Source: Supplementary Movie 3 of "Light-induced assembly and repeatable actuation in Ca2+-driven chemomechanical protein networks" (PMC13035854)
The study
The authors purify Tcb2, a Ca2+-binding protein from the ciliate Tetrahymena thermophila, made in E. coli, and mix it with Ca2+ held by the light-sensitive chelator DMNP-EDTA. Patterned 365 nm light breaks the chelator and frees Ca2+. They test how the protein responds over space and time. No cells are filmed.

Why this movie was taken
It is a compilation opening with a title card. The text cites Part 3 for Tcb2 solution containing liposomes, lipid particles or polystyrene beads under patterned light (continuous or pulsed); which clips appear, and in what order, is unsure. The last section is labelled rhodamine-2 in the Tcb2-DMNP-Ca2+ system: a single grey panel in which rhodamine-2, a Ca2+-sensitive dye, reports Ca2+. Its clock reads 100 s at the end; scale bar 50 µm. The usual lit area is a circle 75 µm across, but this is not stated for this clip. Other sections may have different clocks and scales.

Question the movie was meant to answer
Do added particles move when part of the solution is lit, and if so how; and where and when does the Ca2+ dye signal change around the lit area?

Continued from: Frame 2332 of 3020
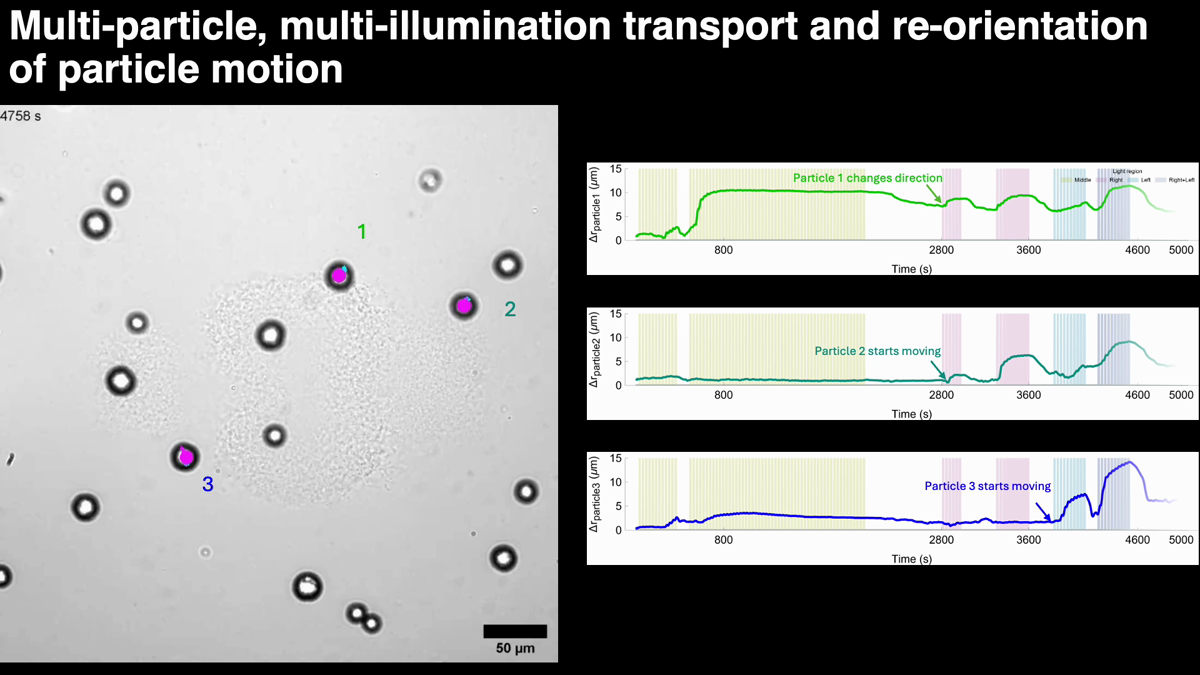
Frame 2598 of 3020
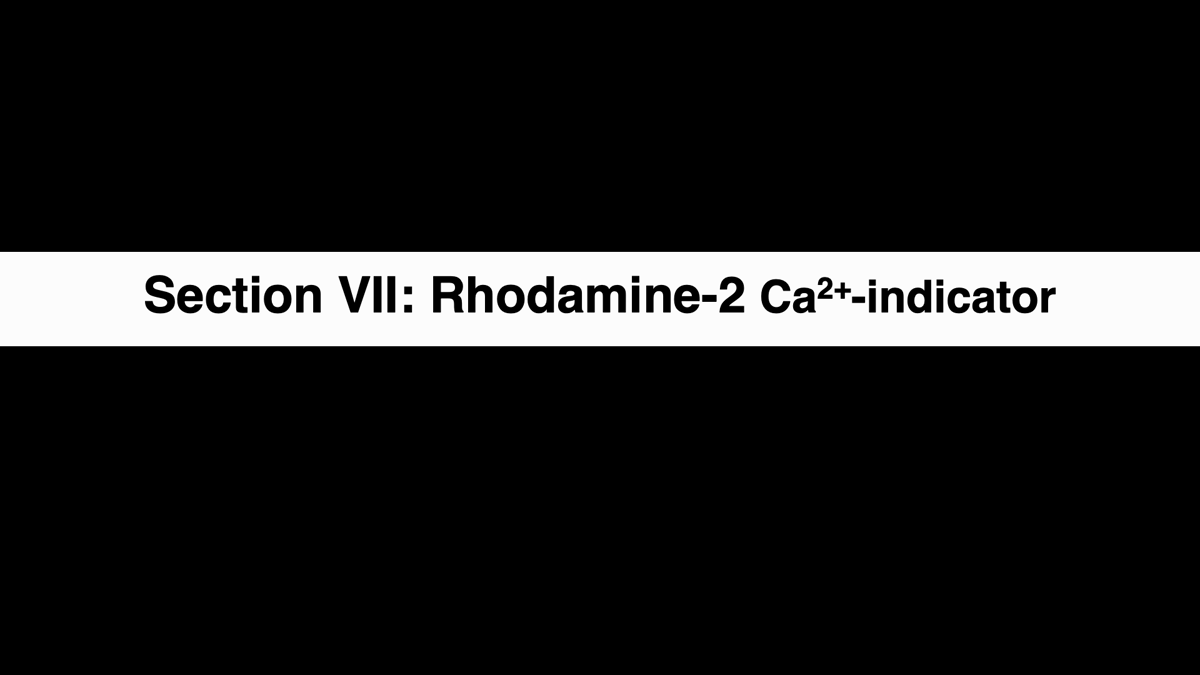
Tcb2's pull leaves cargo only partly returned once the network dissolves. The finished traces end near 5,000 s, with beads 1 and 3 about 6 µm and bead 2 about 4 µm from their starts. Bead 3 recoils quickly and levels off by about 4,700 s, while beads 1 and 2 slow more gradually and flatten nearer 4,900 s. The clip then resets to 0 s, offering an unlit reference with no visible mesh: compared with it, all three beads still sit inward at 4,758 s, as does at least one untracked bead below the lit region, while several distant beads match their starting places. That pattern argues against stage drift. The leftover shift probably reflects irreversible network rearrangement or residual mesh, though fluid flow could contribute.

Released Ca2+ has so far been inferred only from assembly. The rhodamine-2 title shows no Ca2+ data yet; the key test is whether the signal, like the mesh, spreads beyond the light.

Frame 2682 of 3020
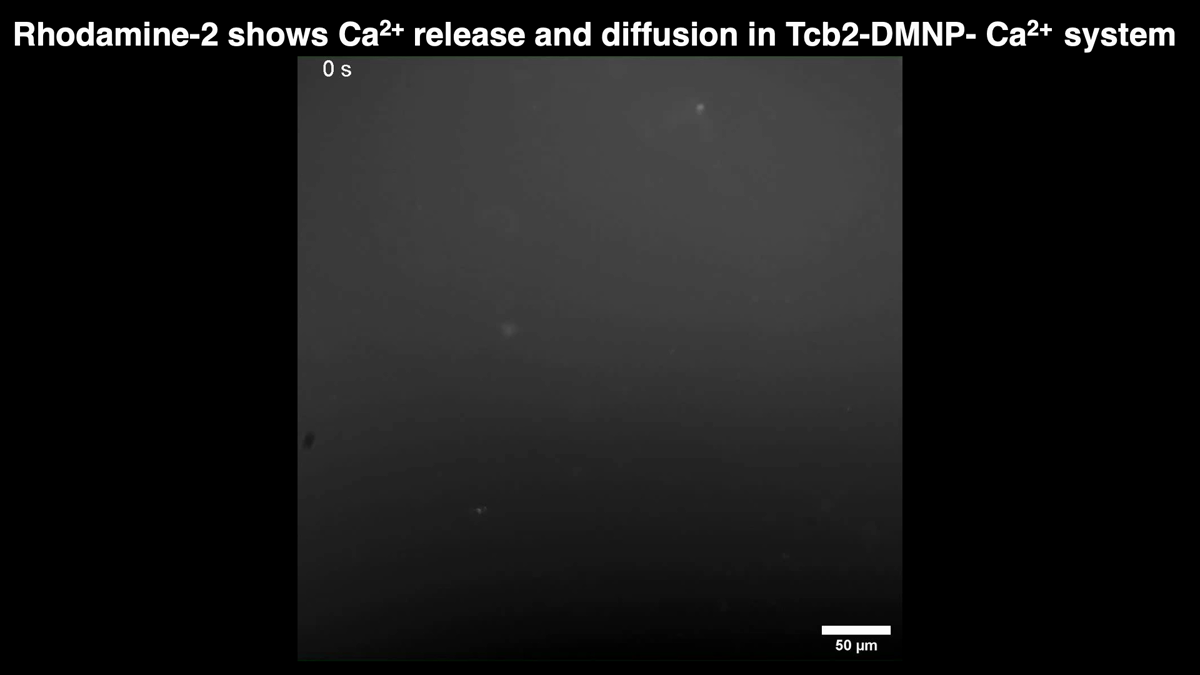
The chelator still holds nearly all the Ca2+ at 0 s. Rhodamine-2 gives only a weak signal with no local peak, so there is no sign yet of light-driven release or of a Tcb2 network. This fits known affinities: intact DMNP-EDTA binds Ca2+ in the nanomolar range, roughly a hundredfold more tightly than rhodamine-2, so it should keep the dye mostly unbound until 365 nm light cleaves it.

The smooth falloff across the field probably reflects uneven excitation rather than a Ca2+ gradient, so only changes from this baseline will be informative. The few bright specks may be dye-binding protein aggregates or debris.

The field spans about 440 µm, wide enough to follow Ca2+ well beyond a 75 µm lit circle, if that size was used. "Release and diffusion" remains the authors' label. A sharp rise within the light followed by a broadening, fading edge would support it.

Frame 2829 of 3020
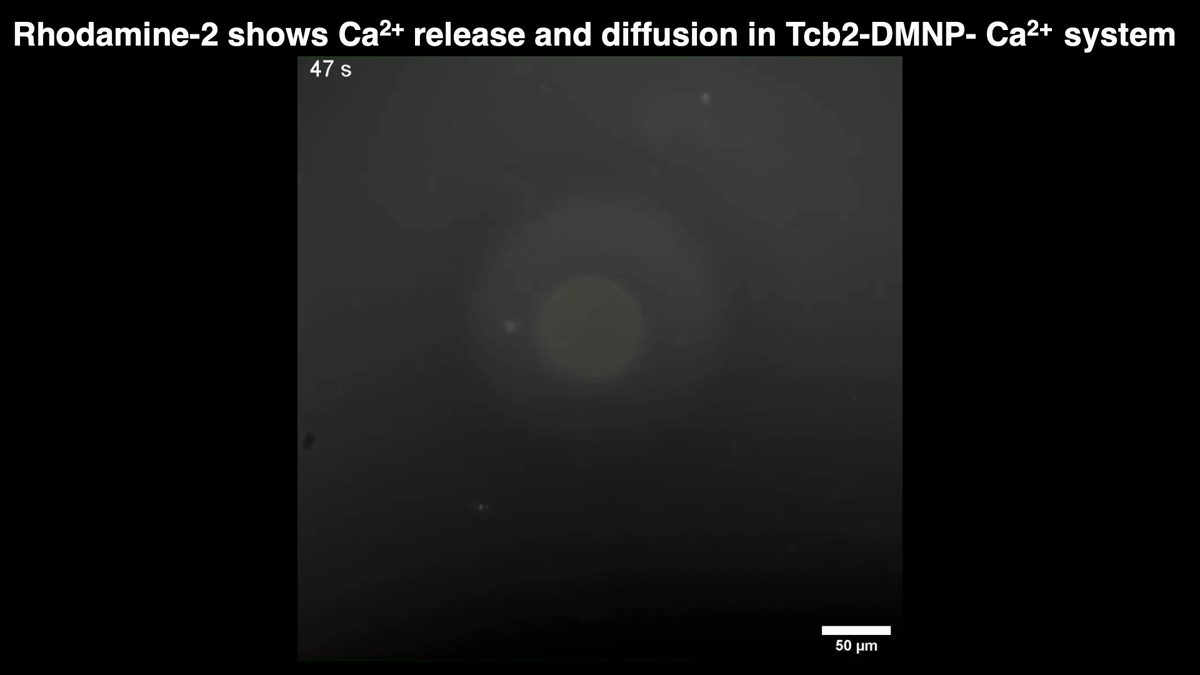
Light frees Ca2+ faster than the chelator can recapture it, so the rhodamine-2 signal rises locally and then spreads well beyond the illuminated area. The marked lit circle is about 75 µm across. The signal is unchanged at 9 s, rising by about 12 s and peaks near 19 s, about a third above its starting level. Its outer edge widens from roughly 110 µm at 19 s to 190 µm at 47 s, advancing at about 1.5 and later 1 µm/s.

Free Ca2+ would cross this distance within seconds, so the slower spread probably reflects repeated binding by intact chelator and Tcb2. The fairly distinct edge also suggests a front that must fill binding sites as it advances.

The lit centre dims after 19 s although the light marker stays on, falling to less than a fifth above the unlit field by 47 s. Other work on this system finds a burst of release, then a slower phase once local caged Ca2+ is used up (PMC12661445), which fits, together with dilution and capture. Dye bleaching must contribute because the unlit field dims too. The spread supports the earlier inference that Ca2+ leaves the light and could drive distant Tcb2 assembly, though no network is resolved here. Some specks begin drifting before the release, so their movement is not evidence of pulling.

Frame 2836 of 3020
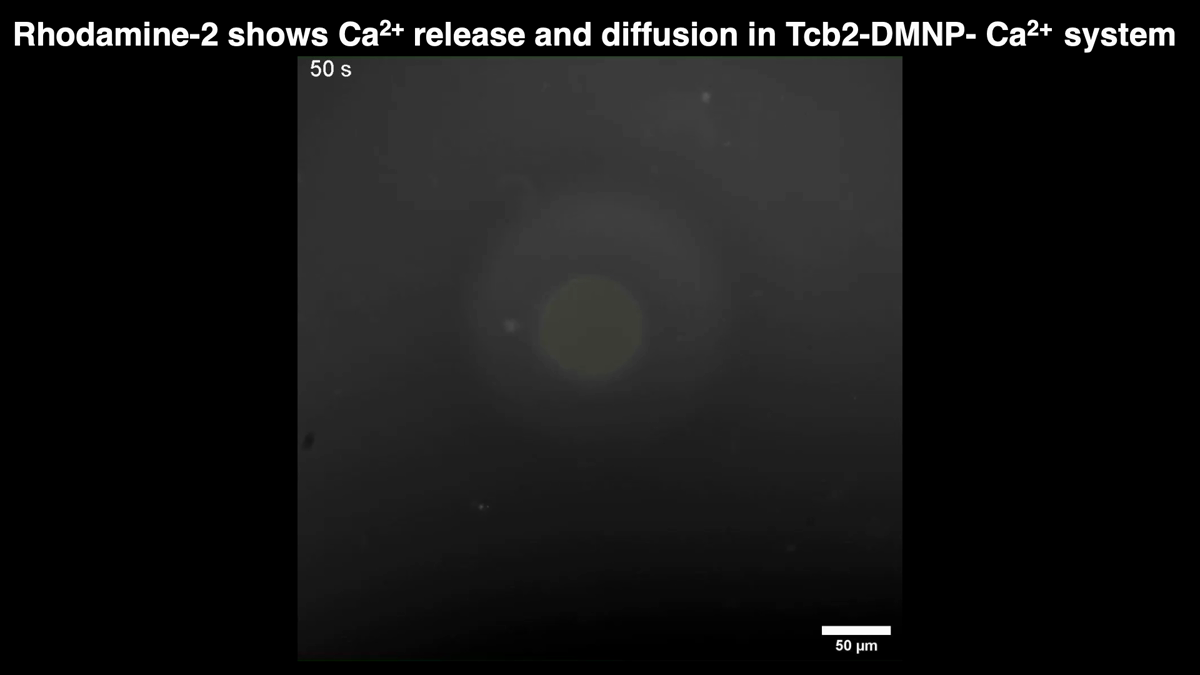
The Ca²⁺ signal barely changes in these 3 s: rhodamine-2 still reports a halo about 190 µm across around the marked 75 µm circle. At the earlier pace of about 1 µm/s its edge should gain only a few micrometres, too little to resolve against so soft a boundary, so this neither confirms nor rules out continued spread.

The halo does look layered. A narrow brighter fringe hugs the lit circle, a dimmer zone surrounds it, and a broad, weaker band lies toward the outer edge, clearest on the better-excited side. The fringe ends at a fixed step about 42 µm from the centre, where it has been since the signal rose, so it is not a wave of escaping Ca²⁺. It is probably the rim of a brighter lit disc showing around the marker. The outer band may be Ca²⁺ released earlier and slowed by binding to chelator and Tcb2. Local dye bleaching, or dye associating with assembled protein, could also shape these layers, and the marker prevents a reliable reading inside the circle.

The bright speck within the halo stays about 60 µm from the circle's centre, so no pulling is detectable here.

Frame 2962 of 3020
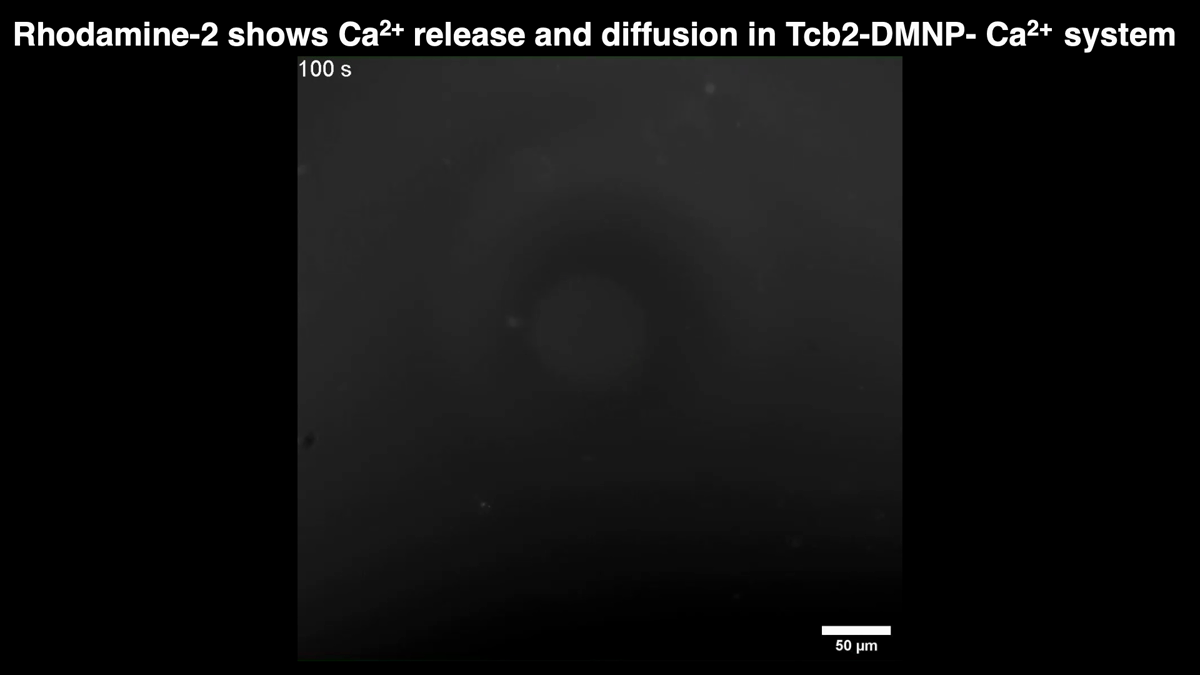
The free-Ca²⁺ signal fades as it spreads: release no longer seems to keep pace with dilution and binding. From 50 to 100 s the brightest part of rhodamine-2's outer band moves from about 80 to 125 µm from the centre, still near 1 µm/s, and weakens until it barely stands out. Meanwhile a dim zone grows from near the lit circle to about 95 µm from its centre. Recapture by chelator or Tcb2 could lower the Ca²⁺ there; Tcb2 is known to reduce the signal of a related dye by competing for Ca²⁺ (PMC12661445). But the zone falls below its surroundings, so outward-diffusing bleached dye, or dye taken up by the protein, probably also contributes. The general dimming suggests widespread bleaching.

With the marker gone, a disc about 80 µm across remains brighter than this zone. Its sharp edge could reflect continuing release, dye held in assembled Tcb2, or, if the light is still on, fluorescence excited by it.

The nearby speck shifts by about 3 µm, but specks far from the light drift in the same direction by 2 µm or more, so no pulling is shown. Dye brightness cannot separate Ca²⁺ loss from dye loss.

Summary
In this cell-free system, light cleaves DMNP-EDTA and the freed Ca²⁺ apparently drives Tcb2 to assemble a network that moves cargo without any added motor. In the liposome section, a network appears by 0.34 s and spreads past its inner zone. Particles it reaches move inward. An intact liposome and a lipid particle ahead of it are carried outward from the moment the network appears, and the liposome speeds up and swings aside as the front nears it by about 7 s.

In the bead section, the first pulses in the middle give meshes that vanish between pulses. Later mesh persists, dissolves in a gap near 400–490 s, then regrows to fill nearly the whole 440 µm field by 1,243 s, and bead 1 is drawn about 10 µm inward. After pulses end near 2,170 s, the mesh dissolves from the outside in by 2,471 s. Light on the right (from 2,800 s), the left (3,830 s) and both sides (4,250 s) redirects the pull, and beads partly slip back after it stops.

Rhodamine-2 brightens locally from about 12 s, peaks near 19 s, spreads to about 190 µm across by 47 s, and fades by 100 s. Chelator and Tcb2 probably slow the spread by binding Ca²⁺.

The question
The movie answers this partly. Particle motion is clear: lighting part of the solution moves cargo directionally. Particles at the network's front are pulled inward, and those ahead are pushed outward (frames 638, 813). Beads move toward the mesh and change direction when the light moves, though some barely respond (frames 1247, 1989, 2332), and they return incompletely (frame 2598). Network pulling is the likely cause, but flow is not excluded.

The dye signal rises at the lit circle and spreads well beyond it within tens of seconds, fading at the centre while the light marker stays on (frames 2682, 2829). Its later pattern is ambiguous, because bleaching or dye binding could mimic Ca²⁺ loss (frame 2962). No clip shows dye and network together.

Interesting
First, cargo direction reverses on contact: particle 1 drifts outward, then turns inward as the front arrives around 2.5–3 s. This could mean that displaced fluid pushes while the attached network pulls. The reversal is clear, the mechanism moderately likely; tracer beads of several sizes and surface coatings would separate flow from attachment.

Second, mesh survives longest at formerly lit sites, and early pulses give meshes that vanish at once while later ones persist. Spent chelator may give the solution a memory of past light. I am moderately sure of the memory, less of its cause: the second block of right-side pulses builds mesh faster but reaches a similar density after the same time. Pre-exposing one spot, or adding fresh chelator, would test it.

Third, a dim zone reaching about 95 µm from the lit centre forms around a brighter disc by 100 s. Assembled Tcb2 could be lowering free Ca²⁺ there, but bleached dye is at least as likely. My confidence is low; a ratiometric Ca²⁺ dye, a Ca²⁺-insensitive dye and a Tcb2-free control, imaged alongside the mesh, would decide.

